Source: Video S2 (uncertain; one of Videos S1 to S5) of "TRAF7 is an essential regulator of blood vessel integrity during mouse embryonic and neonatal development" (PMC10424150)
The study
The authors delete Traf7, which encodes an intracellular signalling adaptor protein, in mice, either throughout the body or only in endothelial cells (the cells lining blood vessels), and examine embryos and newborns. The wild-type and global knockout embryos are compared at embryonic day 9.5 (E9.5) and E10.5.

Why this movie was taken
It belongs to a set of five movies, two of wild-type and three of global knockout embryos at E9.5, made to check the state of the living embryo and its heart. A single whole embryo, apparently out of its yolk sac, is seen from the side on a black background. There is one panel, with no fluorescent marker or stain apparent; the colours appear to be those of the tissue under the lighting. No clock or scale bar is printed, and frame interval and duration are not stated.

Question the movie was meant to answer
Is there any movement in the embryo, in particular of the heart, and if so where and with what pattern?

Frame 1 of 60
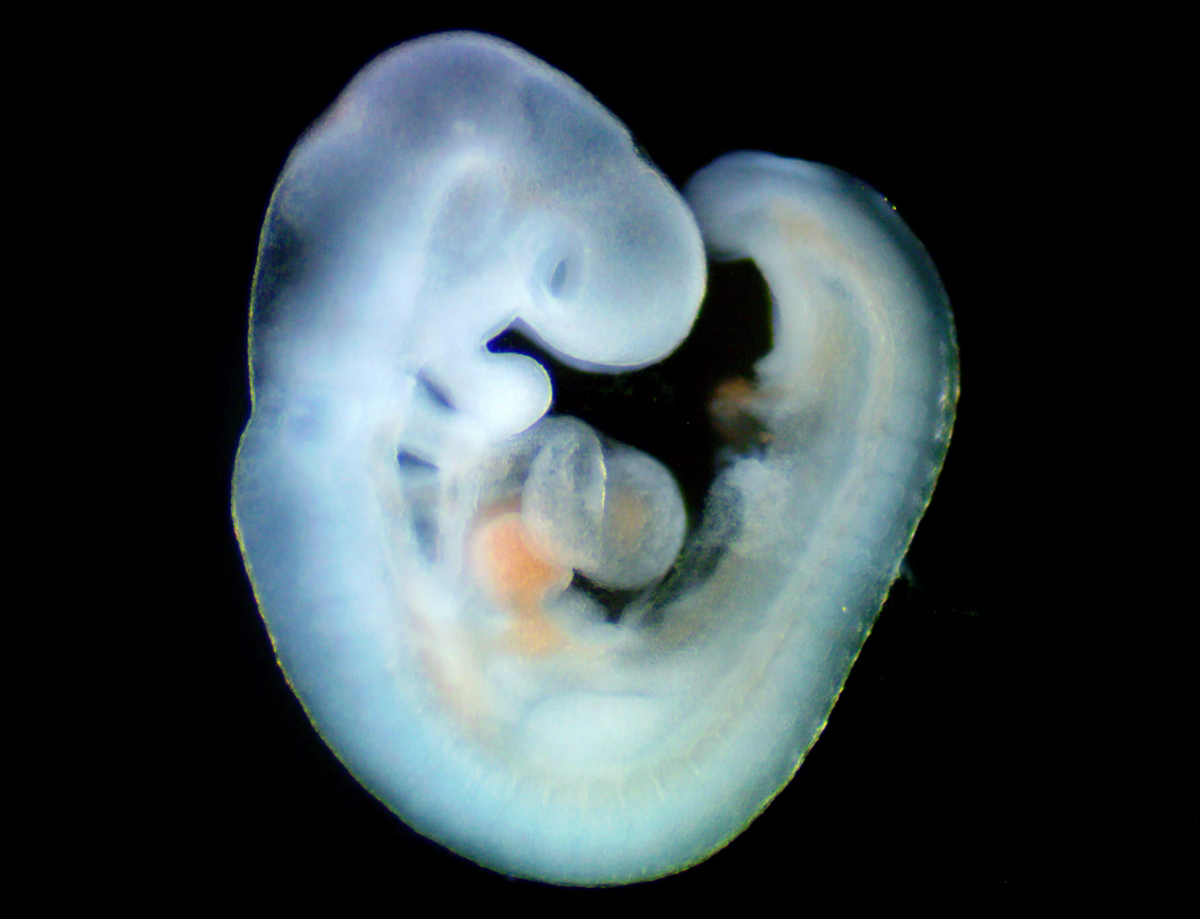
This embryo has an anatomy that fits about E9.5: brain vesicles, an eye rudiment, pharyngeal arches, a forelimb bud, somites along the trunk and a curled tail. Its heart is a looped tube below the first arch, with a blood-filled chamber, probably the atrium, leading toward translucent ventricular and outflow segments. In normal mouse embryos at this stage, pacemaker cells near the inflow trigger a wave of contraction through gap junctions, so atrium and then ventricle squeeze blood into the arch arteries and dorsal aortae. Cardiac jelly and early cushions help limit backflow.

TRAF7 is known to work with MEKK3, part of a flow-responsive endothelial pathway. Its loss could therefore disturb vessels or heart, and the movie asks whether this heart still beats, and in what order its chambers contract. The genotype is unknown.

Haemoglobin-bearing primitive red cells, the source of the orange tint, are concentrated in the atrium and inflow, with a fainter pool in one ventricular chamber. That could reflect atrial filling, or pooling in a weak heart; one frame cannot decide. The blood-stained tissue at the belly is probably the cut umbilical or vitelline connection, so any beat now would run without normal yolk-sac and placental return.

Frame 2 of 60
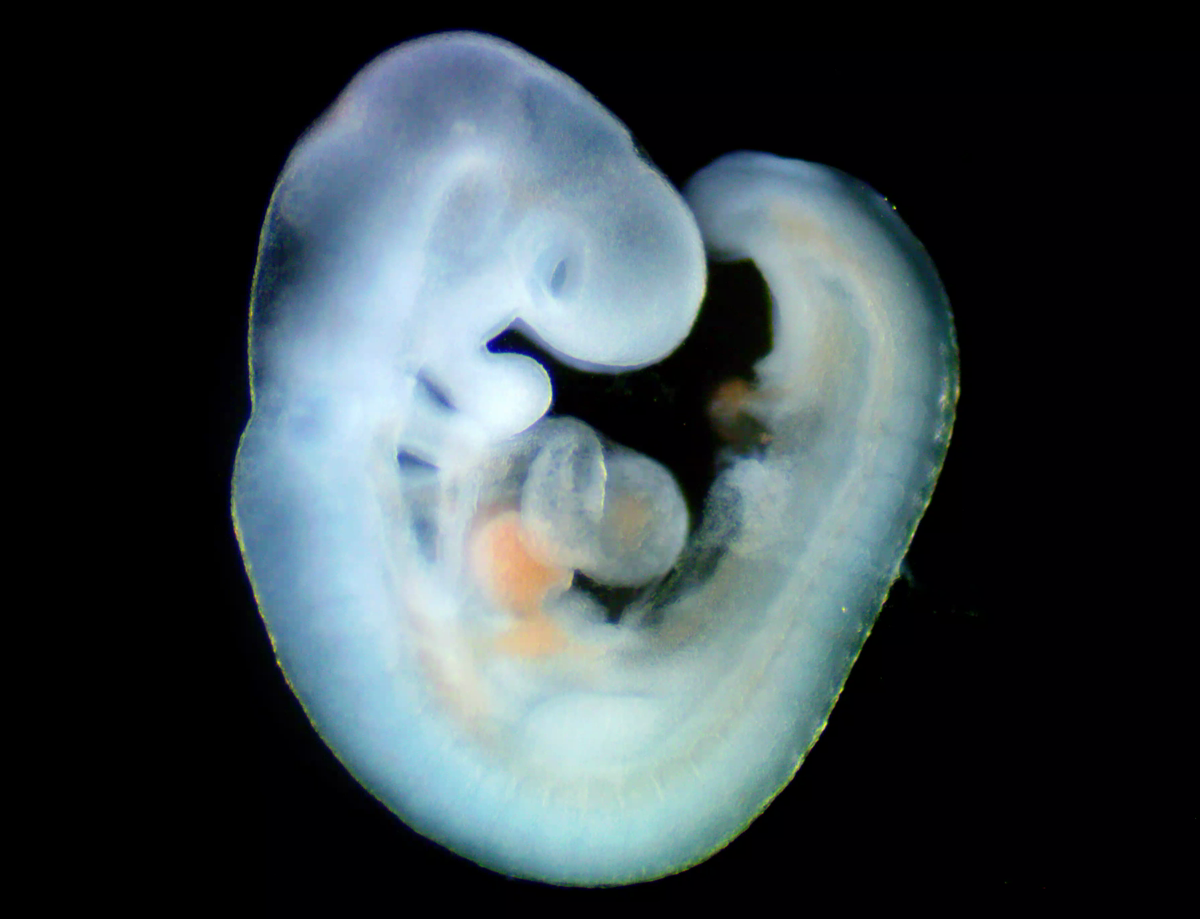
The heart is beating: its inflow end, atrium and ventricle all change shape while the head and trunk stay still, so this is local muscle action rather than drift. The red-cell column pinches where the inflow tract (probably the sinus venosus) meets the atrium, and the pool just upstream becomes broader and more deeply coloured. The red-cell area of the atrium shrinks at the same time, by about 3%. The neighbouring ventricle changes shape rather than simply swelling, because its caudal margin draws inward while its free wall bulges outward.

A smaller atrium beside a fuller upstream pool fits atrial and sinoatrial myocardium contracting and pushing some blood back, since proper valves have not yet formed. Strong backward flow is known from other mouse embryos at E9.0 (PMC7712379). Simple refilling of the inflow would not explain the atrial loss. Opposite movements of the two ventricular margins are hard to get from passive filling alone, so the ventricular muscle is probably shortening too. All of this appears within one frame step, so the order of the chambers cannot yet be read.

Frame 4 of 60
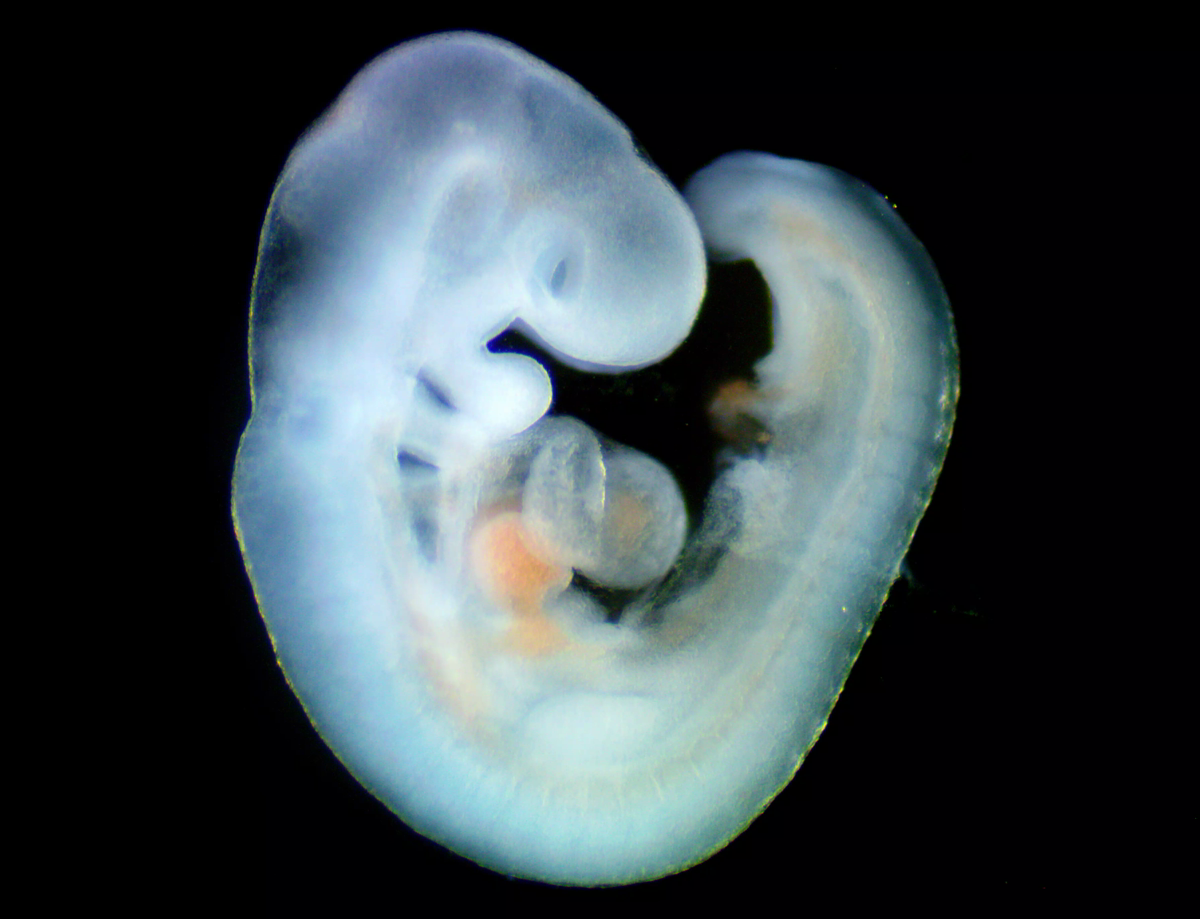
The heart completes this beat and begins to relax. The ventricle deforms most in the middle of the interval, with its free wall pushed out by about 7% of its resting distance from the chamber centre while its caudal margin stays drawn in, and then recoils most of the way. Red cells that had collected in the inflow tract then rejoin the atrial blood through a wider sinoatrial neck. The upstream pool pales and the atrium regains some of its red-cell area, so the atrium is probably refilling.

Two processes could drive the refilling. The sinus venosus may be squeezing blood forward, or the myocardium at the junction may be relaxing and letting blood move in passively. Both fit the low-pressure inflow of an early heart, and the frames cannot separate them. The reopening shows that the narrowing was the brief, reversible phase of a beat.

The ventricle therefore takes part in the same beat as the inflow. Its opposed wall movements fit active contraction, but how much blood it ejects is not visible, and the faint central pool remains.

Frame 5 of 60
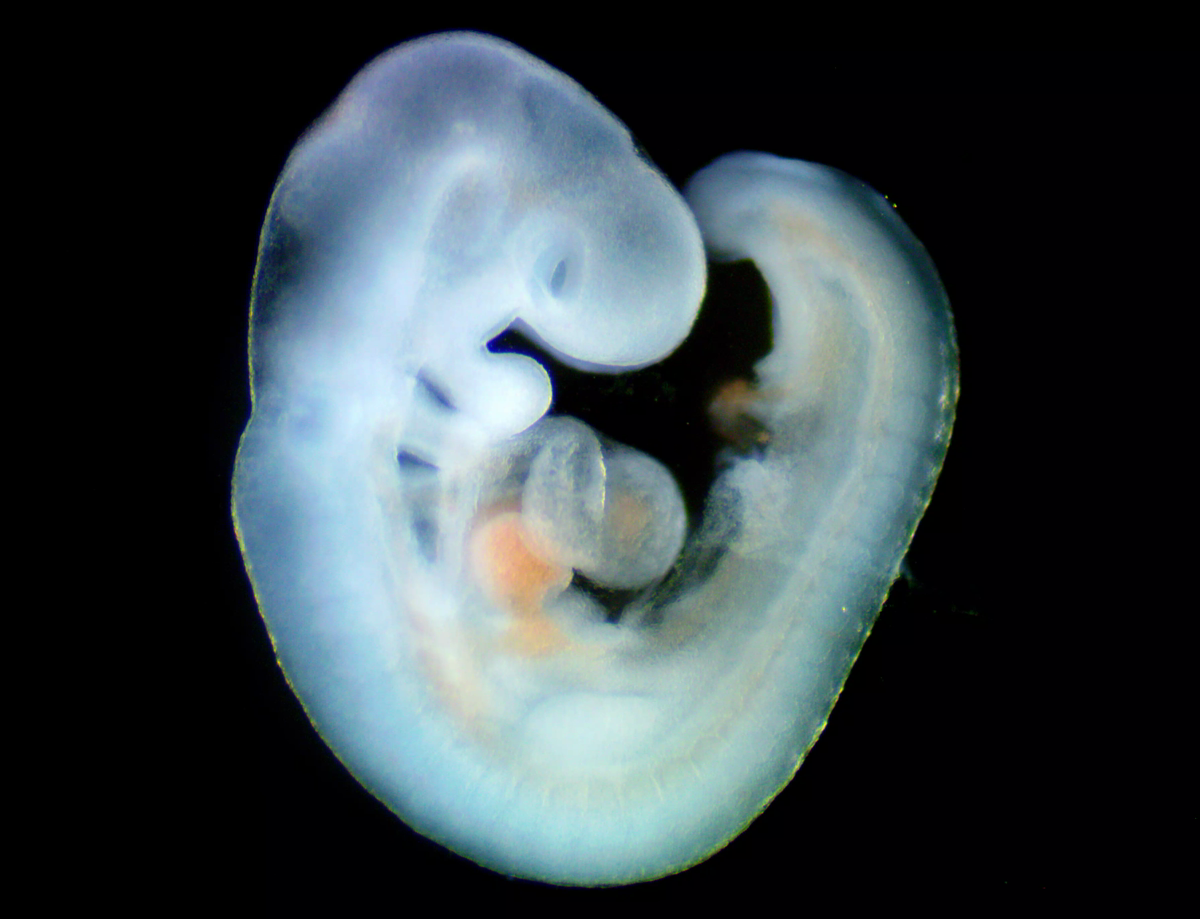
The heart is finishing its relaxation after the beat, with no new squeeze in any chamber over this interval. The atrium stays round and full of red cells, its neck to the inflow tract remains open, and the pool upstream pales a little further. The ventricle settles back close to its resting outline around its faint central blood pool. The outflow segment is unchanged.

This fits relaxed myocardium refilling at low pressure until the next pacemaker impulse. A pause like this is most simply ordinary diastole sampled over a short step. It could also be part of a slowed rhythm, since embryonic mouse hearts beat more slowly when cooled outside the uterus. With the frame interval unknown, the pause cannot be turned into a heart rate or used to infer genotype. Inflow and ventricle have moved in the same beat, but one beat does not show which led.

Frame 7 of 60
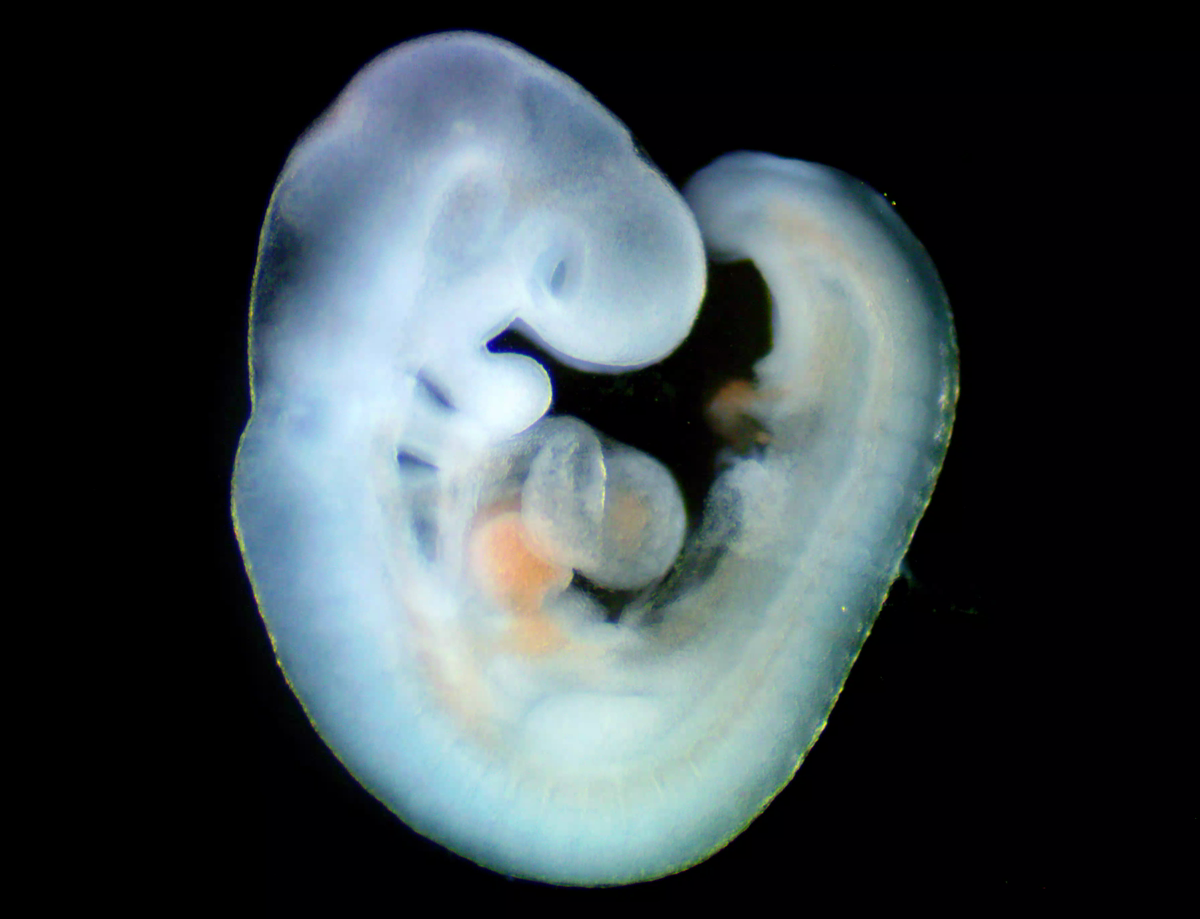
The heart stays in its resting phase, and no new contraction has visibly started. The atrium remains full of red cells and continuous with the inflow tract. The ventricle and outflow segment keep their outlines, and the faint blood pool stays in the centre of the ventricle. Any difference at the sinoatrial neck is too slight to call a squeeze.

The pause has therefore lasted through several sampled frames with the atrium loaded. In other embryonic mouse hearts, pacemaker cells near the inflow depolarise slowly during this phase, partly through HCN4 channels, while the working myocardium clears calcium and stays relaxed. That is probably the state here, but the electrical activity cannot be seen. After one complete beat, continued rest fits ordinary diastole, perhaps lengthened by cooling. Whether the beat recurs, and how regularly, will show only when the inflow contracts again.

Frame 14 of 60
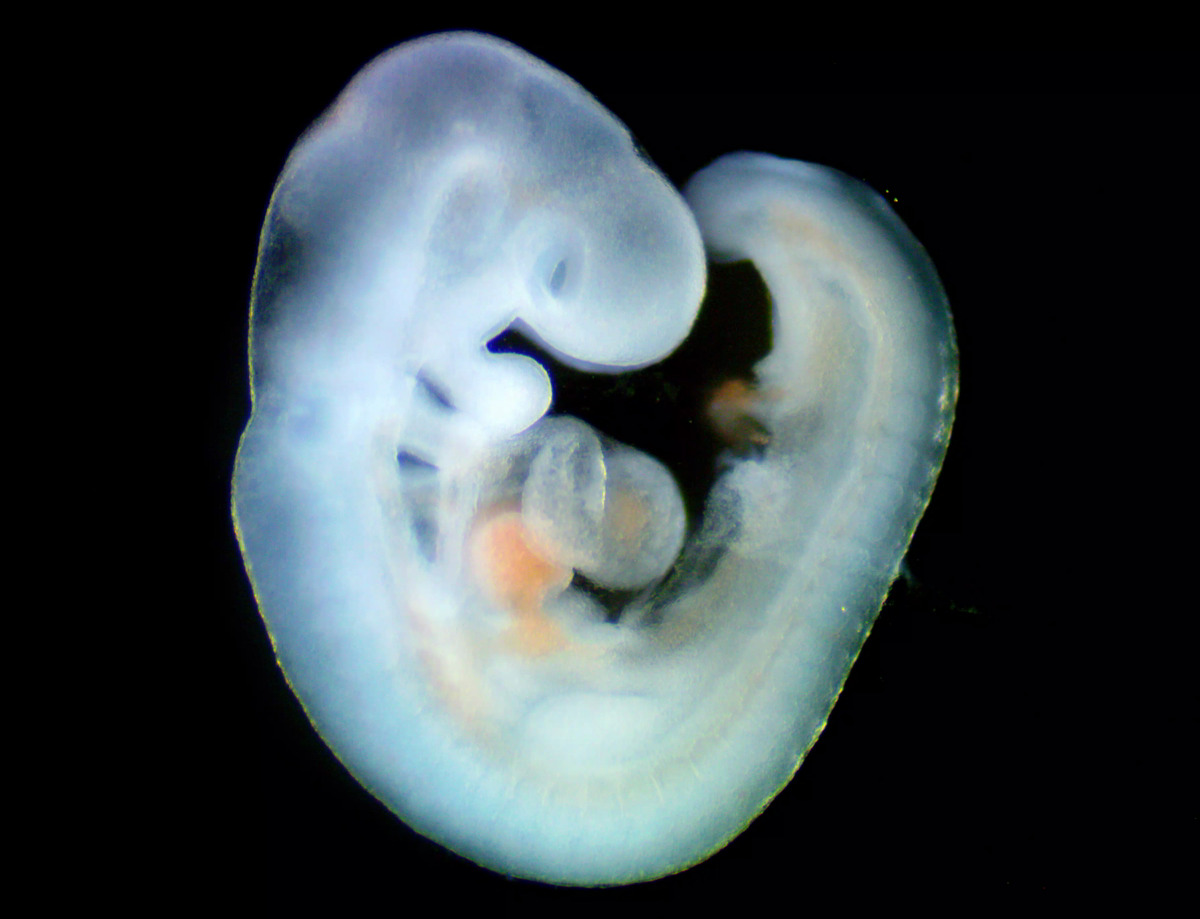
The heart beats again within this interval and returns to rest. The inflow leads: the upstream red-cell pool begins to deepen while the ventricular free wall is still in its resting position. One frame later the sinoatrial neck is pinched, the atrium has lost about 5% of its red-cell area, and the ventricle is reshaped, with its caudal margin drawn in and its free wall pushed out. Recovery then takes about two frames, and the following frames are quiet.

This is the same movement as in the first beat, about six to seven frames later, so a repeating pacemaker-driven contraction is the best explanation. Passive sloshing would not readily give a fast onset, a slower recovery and a long rest. The inflow moving before the ventricular free wall fits a wave that starts near the venous pole, although one beat gives only one example of the order.

Now the neck is open, the upstream pool is pale and the atrium is fully loaded again. No chamber progressively distends, and no red cells visibly collect around the heart. The earlier rest was therefore an ordinary pause between beats rather than an arrest.

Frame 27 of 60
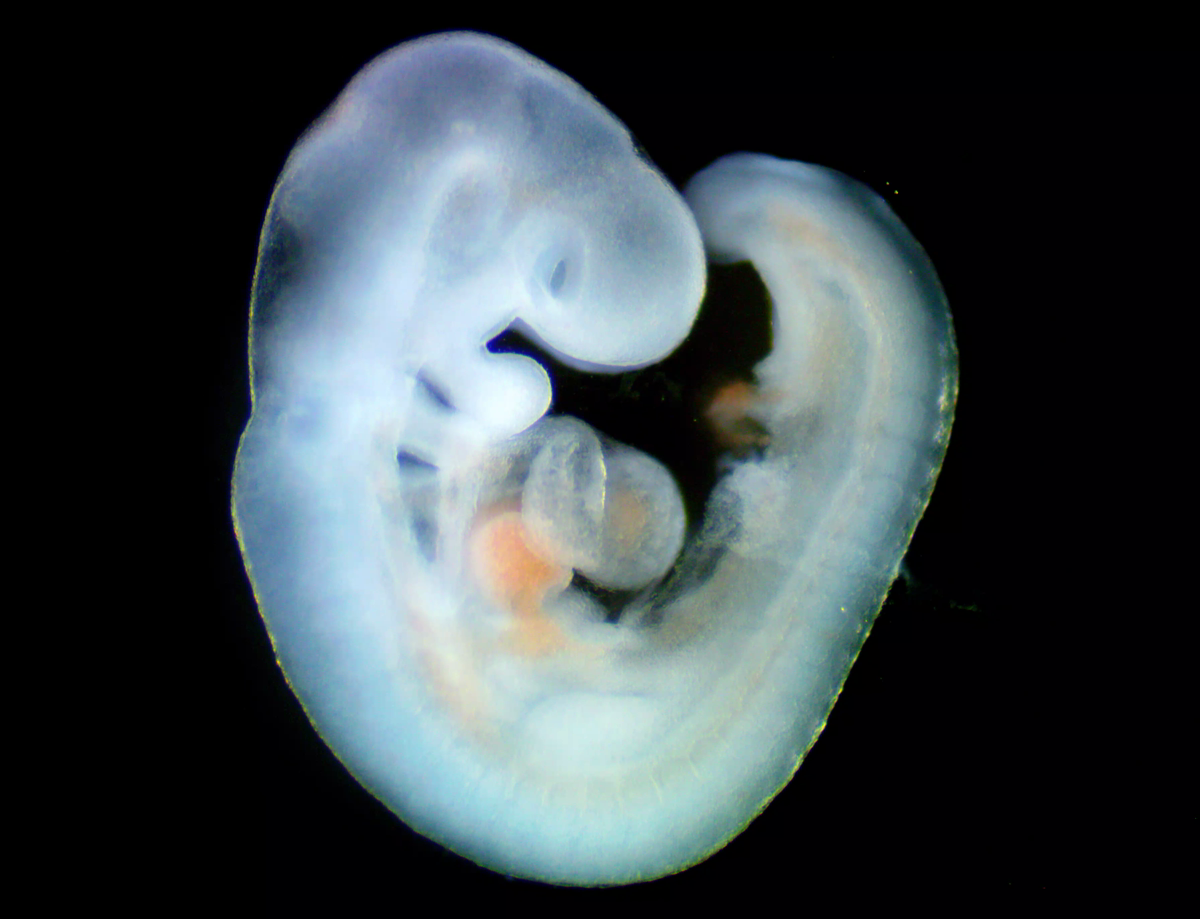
The heart keeps a regular rhythm, completing two more beats and then resting with the sinoatrial neck open and the atrium loaded. In each beat the neck narrows over a deepening upstream pool of red cells and the atrium gives up a few per cent of its red-cell area. The ventricle's caudal margin draws in, its free wall bulges out, and everything relaxes over the next two to three frames. Beats recur every six to seven frames, so paced myocardium is much more likely than chance sloshing.

The ventricle joins every beat, so there is no sign of atrial beats failing to reach it. The caudal ventricular margin, near the inflow, tends to reach its inward position before the free wall reaches its outward peak. That fits contraction spreading from the inflow side across the chamber, but the lag is at most about one frame.

The strokes are small: the atrium never visibly empties, and the ventricle keeps a central pool. Cooling, low preload after loss of the yolk-sac circulation, or a thick wall whose lumen narrows more than its outer surface could each explain this. Genotype cannot be inferred. Head and trunk stay still.

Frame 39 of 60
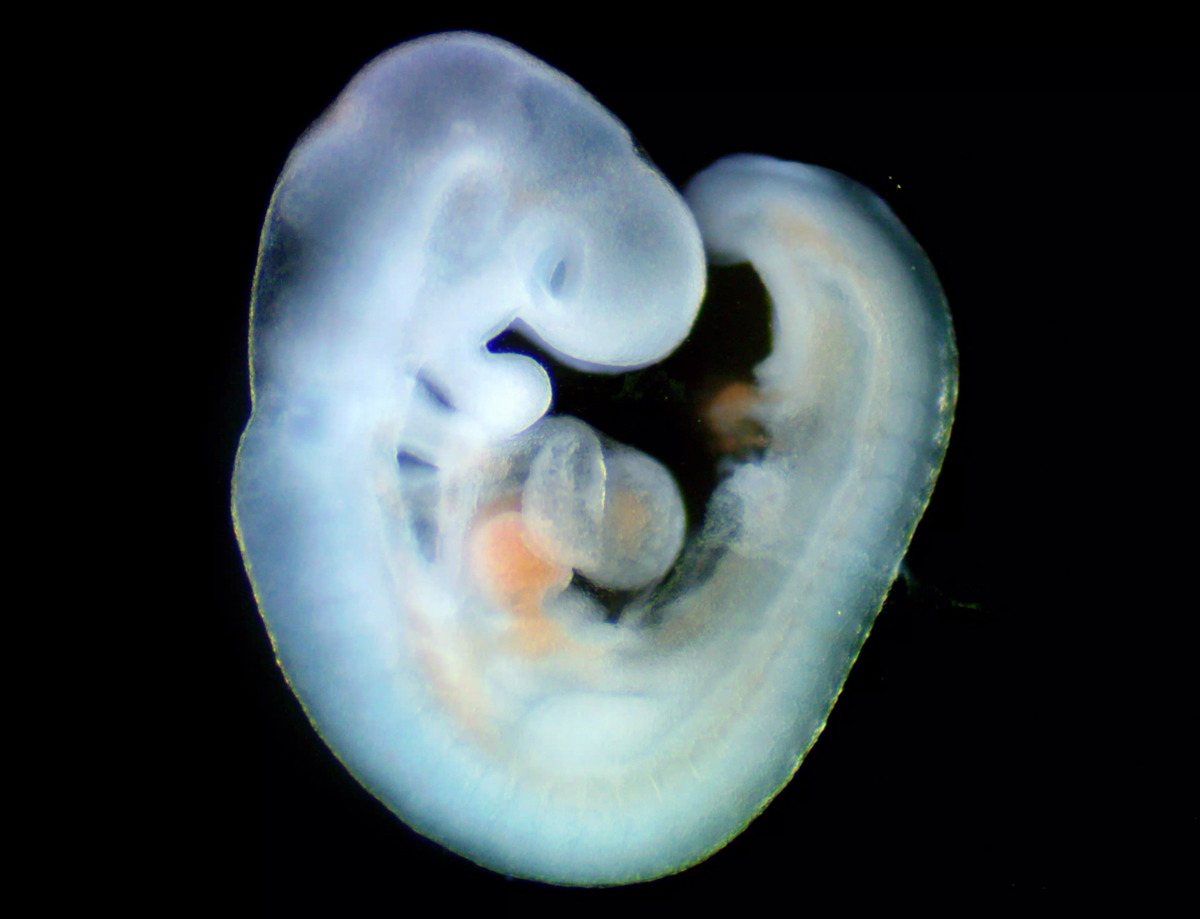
The heart continues at the same pace, with two further complete beats and then rest, its neck open and its atrium loaded. The interval between beats is still six to seven frames, and the excursions of inflow and ventricle remain within the range of earlier beats. Repetition without fading suggests that the tissue still has enough ATP and calcium cycling to drive it, although the electrical activity itself is not visible.

The ventricular movement is small but clear of the frame-to-frame flicker. Its free wall moves out while its caudal and cranial margins move in, and all return together. Filling alone should push the margins outward, so this reshaping favours ventricular contraction, probably with some displacement of the chamber as the atrium shortens. In the later of the two beats the upstream pool is already well filled while the free wall has only begun to move, so the inflow again appears to lead.

The atrium loses only a few per cent of its red-cell area at each beat and does not distend. Cooling, low preload or weak contraction remain possible reasons for the small stroke, and genotype remains open.

